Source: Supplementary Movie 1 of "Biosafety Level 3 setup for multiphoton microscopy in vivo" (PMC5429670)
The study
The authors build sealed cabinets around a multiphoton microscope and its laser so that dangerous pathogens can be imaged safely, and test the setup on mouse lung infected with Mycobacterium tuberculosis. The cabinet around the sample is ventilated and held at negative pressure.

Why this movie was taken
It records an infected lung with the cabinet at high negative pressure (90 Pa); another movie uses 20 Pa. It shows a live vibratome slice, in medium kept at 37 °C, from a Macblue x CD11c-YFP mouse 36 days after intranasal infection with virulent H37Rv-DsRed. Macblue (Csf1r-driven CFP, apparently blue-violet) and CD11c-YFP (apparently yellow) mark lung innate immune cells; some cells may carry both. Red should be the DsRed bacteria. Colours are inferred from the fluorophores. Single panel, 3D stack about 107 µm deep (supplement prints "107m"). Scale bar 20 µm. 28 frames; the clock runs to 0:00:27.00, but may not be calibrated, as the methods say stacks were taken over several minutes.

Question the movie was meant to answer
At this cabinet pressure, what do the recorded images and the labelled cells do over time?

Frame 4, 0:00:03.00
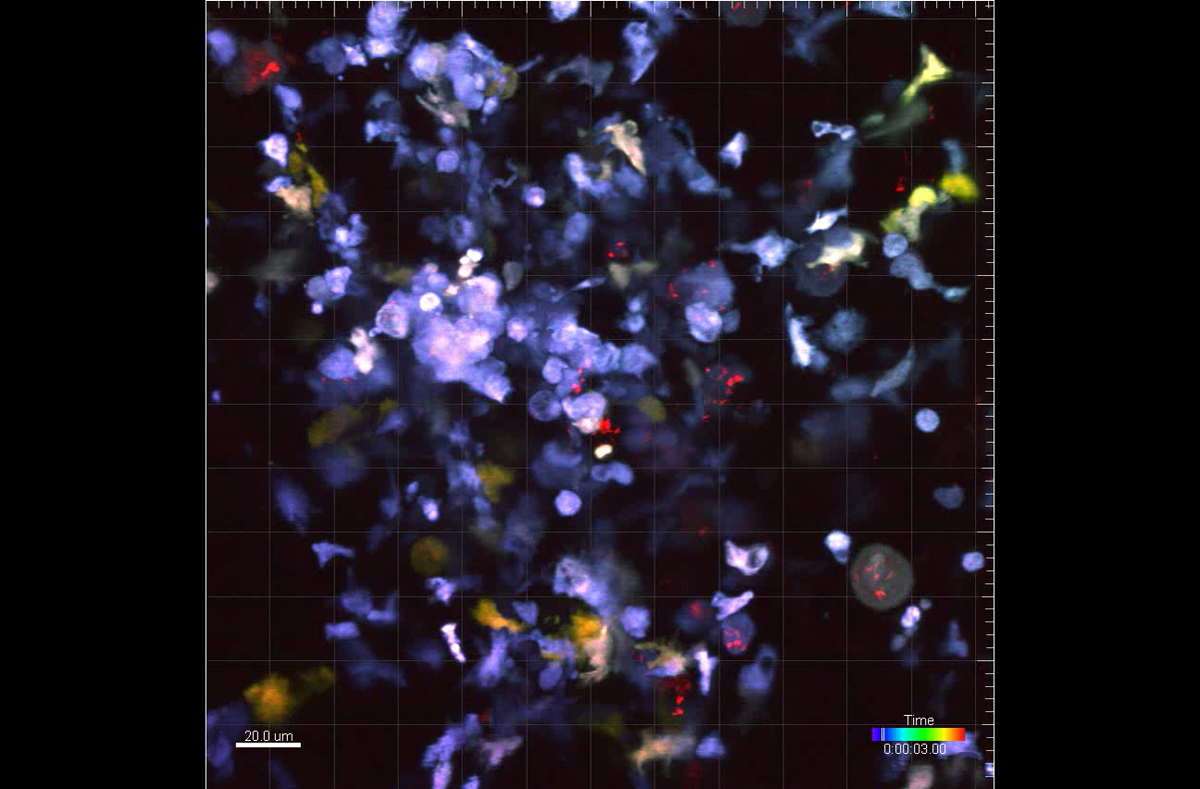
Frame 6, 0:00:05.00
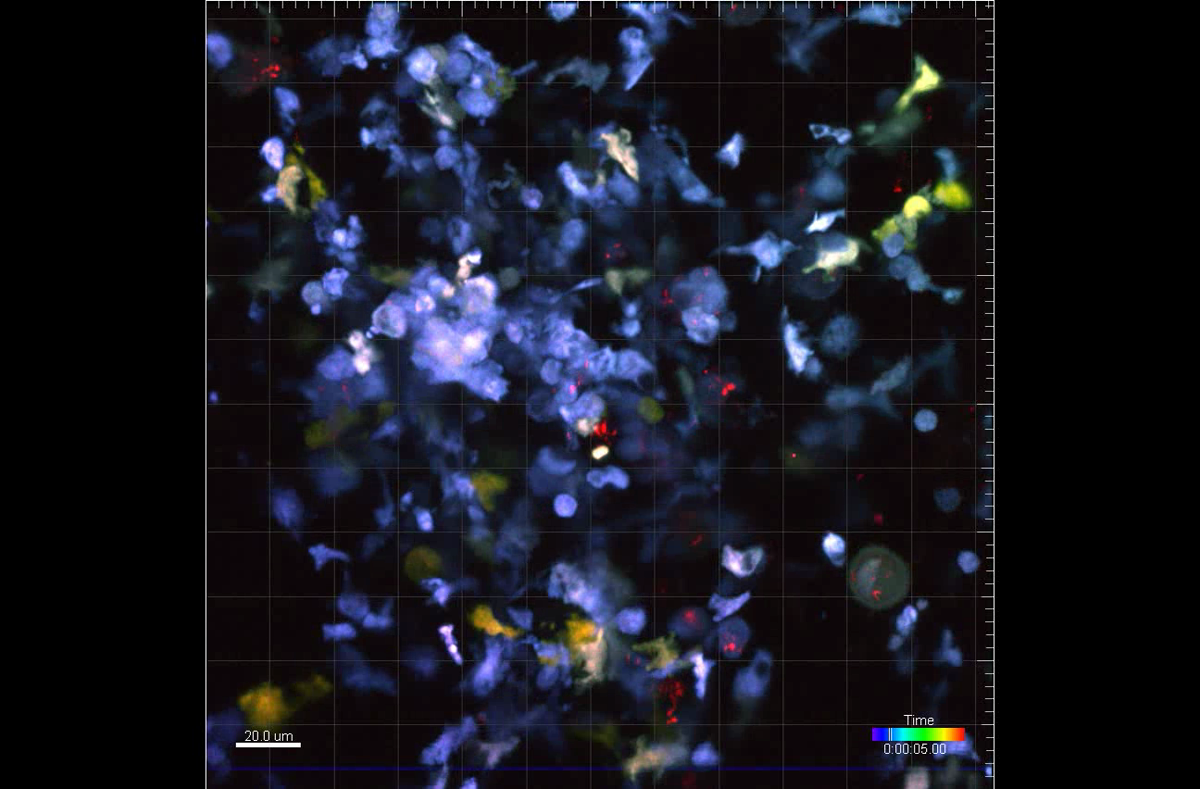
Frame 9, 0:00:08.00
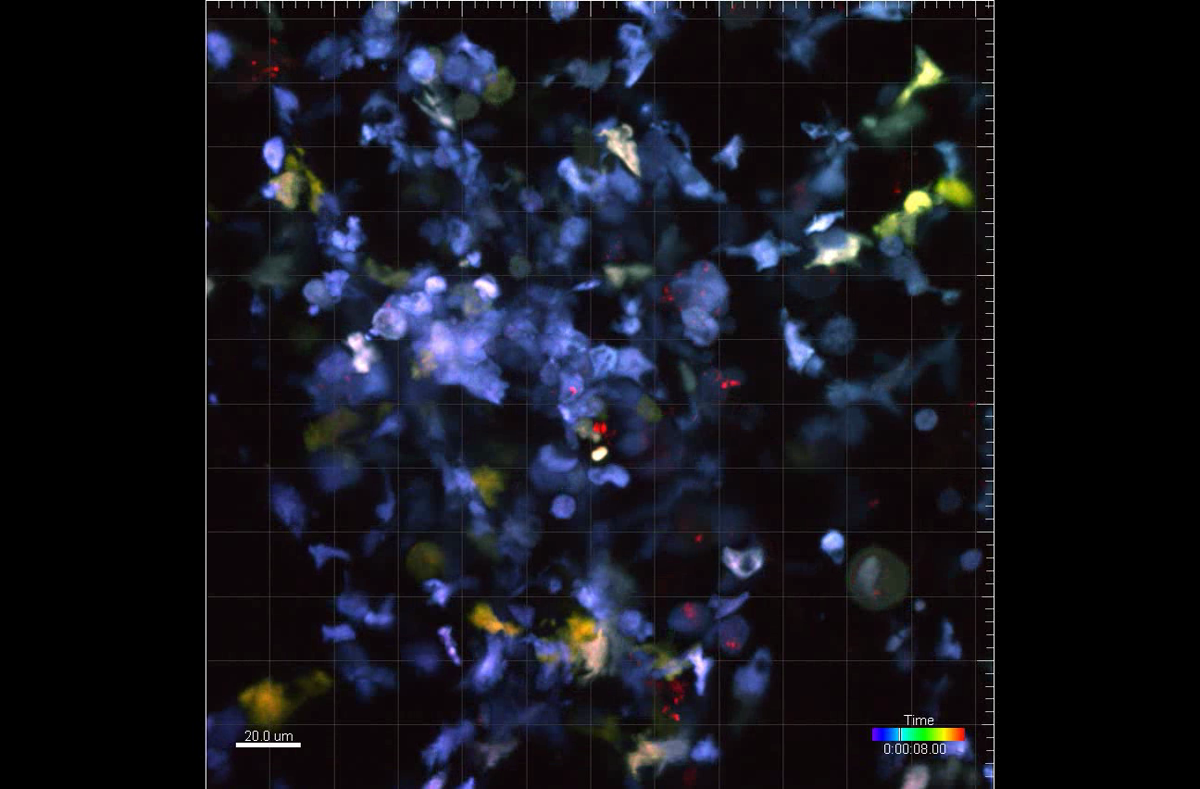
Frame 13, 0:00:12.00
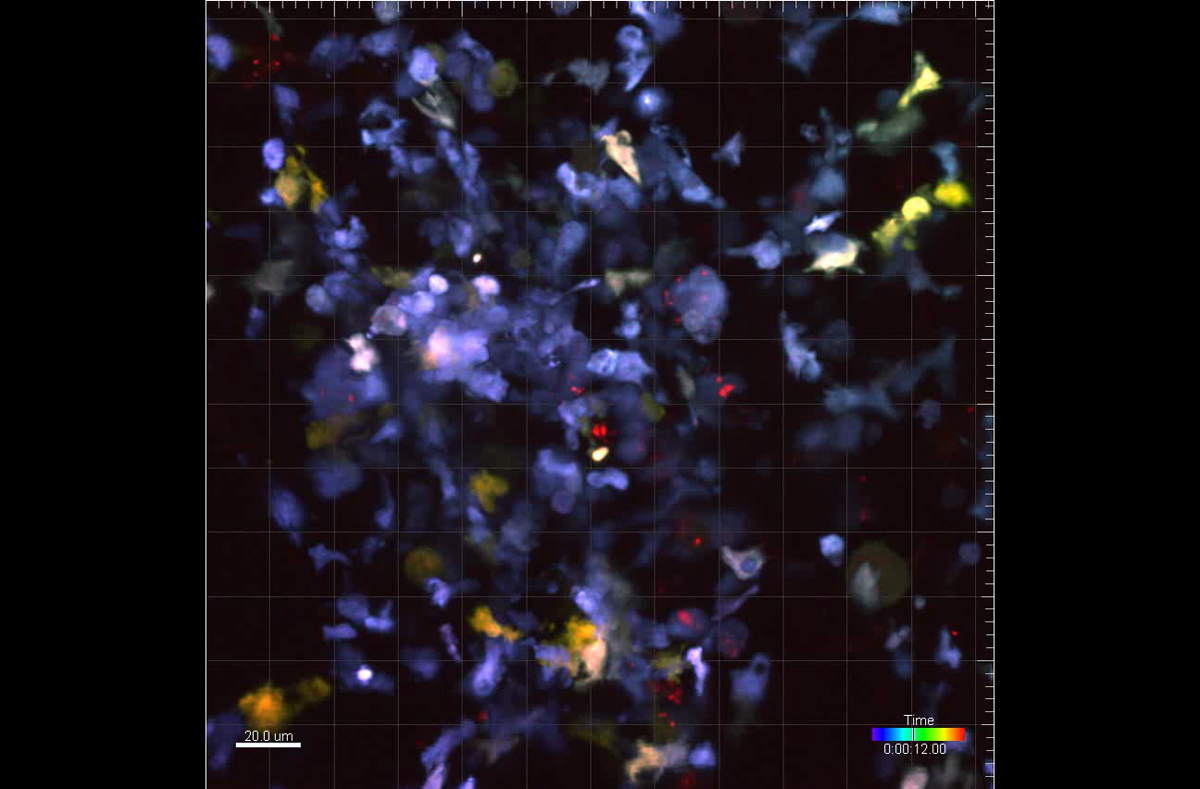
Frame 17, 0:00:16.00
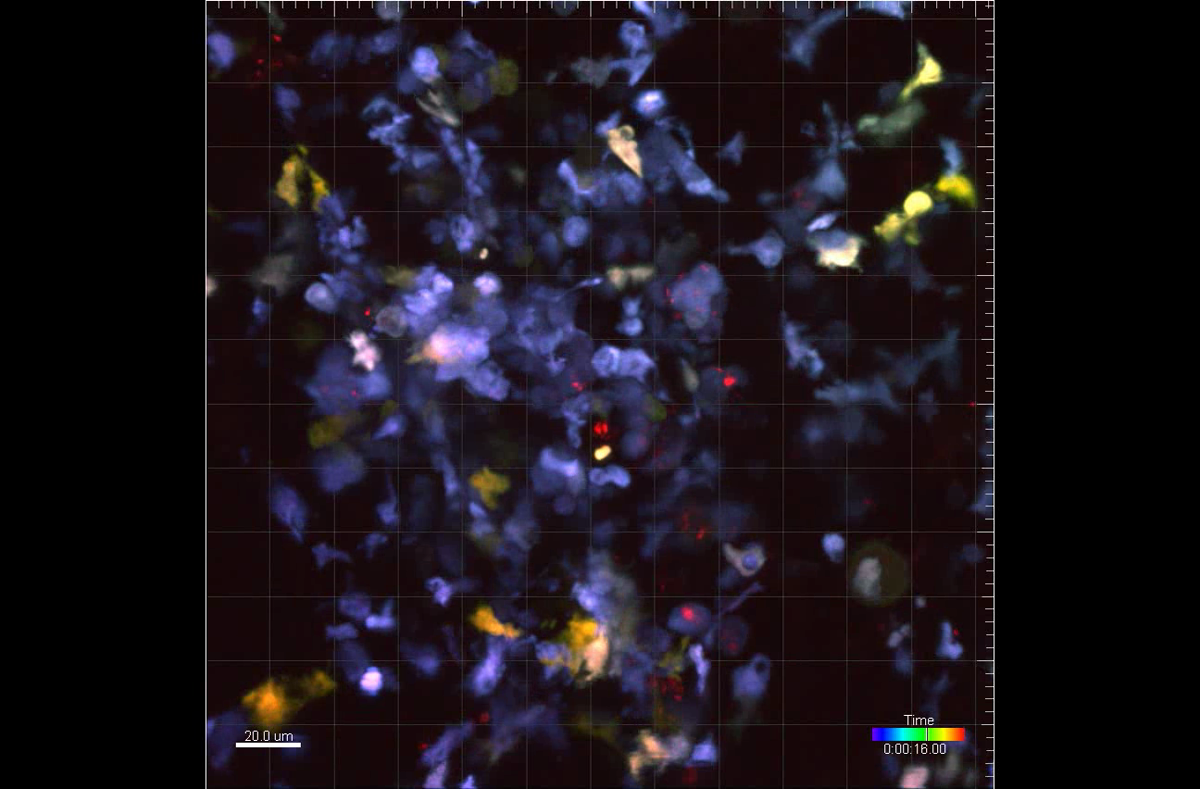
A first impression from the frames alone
A pale inner body outlasts the infected round cell and changes shape on its own. Seen: the round host fades almost to nothing, while the textured inner body keeps its signal and goes from crescent to wedge to lobed, elongated form. Its position hardly changes. Inference: a host nucleus or vacuole sharing the host's cytosolic reporter should fade with it, so the body may be a second phagocyte entering, feeding on or overlying a dying infected macrophage. If inside, this would be live cell-in-cell behaviour or efferocytosis of an infected cell. A dense autofluorescent inclusion could also resist fading, though its reshaping is harder to explain.

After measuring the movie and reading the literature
Two stacked cells mimic a cell inside another
In one infected lung cell, a pale body that seems to sit inside it wobbles with a different part of the shaken tissue than the cell does, so it is probably a separate object lined up with it in the flattened image rather than a cell inside a cell.

The first reader saw a pale body persisting inside a fading, bacilli-laden round cell and asked whether a second phagocyte was entering, eating or merely overlying it. This is one pair in one movie.

No z data exist in the file, so the decisive test, an xz view, cannot be run. What follows infers depth from motion.

The picture is real. A round cell about 19 um across loses nearly all its signal without shrinking. A pale body emerges within its outline from about frame 4 and brightens. Most reshaping is early, while the host still masks it or when the image jumps; after motion correction the body is nearly constant from frame 17.

The authors report that airflow at 90 Pa shakes the slice, and stacks are collected plane by plane at 1 um steps. Objects at one depth should jump together. In y, the body and host do not: correlations are at or below +0.08 in 16 of 16 combinations of host region and detrending. This is not tracking failure: when the body's motion is injected into the host images, the same tracker recovers it at r = 0.77-0.94. The body's two halves agree at 0.86. Of 604 tiles, 391 follow the body, 42 the host, none both. Free-standing pale objects with no host around them follow the body's motion.

The best account is two objects in line of sight, one revealed as the other fades. Of the reader's options, overlying (above or below) survives; entry, feeding and cell-in-cell are not supported.

Several measurements are unhelpful or adverse. The body never leaves the host outline. The host's bottom arc fits two motion groups about equally. Motion in x is mostly shared, body and host correlating at about 0.5. The bootstrap allows a weak positive y-correlation, up to 0.29. Brightening is mixed: only 5 of 9 other large pale objects brighten, and a neighbour with body-like motion dims. An inclusion or phagocyte at one pole of the host is therefore still possible. Cell identity, order in depth, and the causes of fading and brightening are untested.

None of three other movies showed a clear second case. The paper reports the shaking but, in the text, Fig. 3 and movie stills I saw, not this apparent inclusion. Uptake of dead infected macrophages by other macrophages is already described in culture (PMC5319838). The value here is a caution about reading containment from projections of an unstable sample.

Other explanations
1. Cell-in-cell, entry or efferocytosis inside the host (about 4%). For: stays within the outline; host fades; residual early reshaping. Against: motion not shared; no entry path seen.
2. Inclusion or phagocyte at one pole of the same host (about 7%). For: similar red, green and blue levels fit broad autofluorescence; jitter might decorrelate within about 10 um of depth; 2% of tile pairs 12 um apart in the image plane do reach r <= -0.2. Against: body halves agree at 0.86; host and body match non-overlapping tile sets. Lateral pairs do not strictly test axial separation.
3. Host nucleus or vacuole (under 1%): signal rises and motion differs.
4. Bleaching, unmixing or display scaling alone (under 1%): blue fades field-wide and the red background flickers, but this cannot give one patch its own motion.

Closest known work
PMC5429670 (opened): same movie and the general cause, shaking at 90 Pa. Left over: that the shaking can be used to show this one apparent inclusion does not move with its host.
PMC5319838 (opened, passages): cultured human macrophages internalise dead Mtb-infected macrophages. Same as the biological event proposed; differs in being culture, about 80 h, and directly tracked. The proposed event would not be new in kind.
PMC7318612 (this id was cited in error in my first draft for motion correction; it is a z-motion correction paper seen as abstract only): related artefact, brain imaging.
PMC7822748 (abstract only): lung macrophages are autofluorescent.

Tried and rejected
Host shrinkage as a sign of leaving the stack: diameter steady. Outline overlap: always inside, so not decisive. Bacilli as a second host marker: fade by about frame 9, too few frames to decide. x-jitter: shared field-wide, does not separate the two. Body area growth 24 to 70 um2: partly mechanical, because the threshold follows the fading host. Brightening of similar objects: mixed, 5 of 9. Pale objects as one depth class: rejected, since (365,352) follows the host more than the body, r = 0.55 against 0.20.

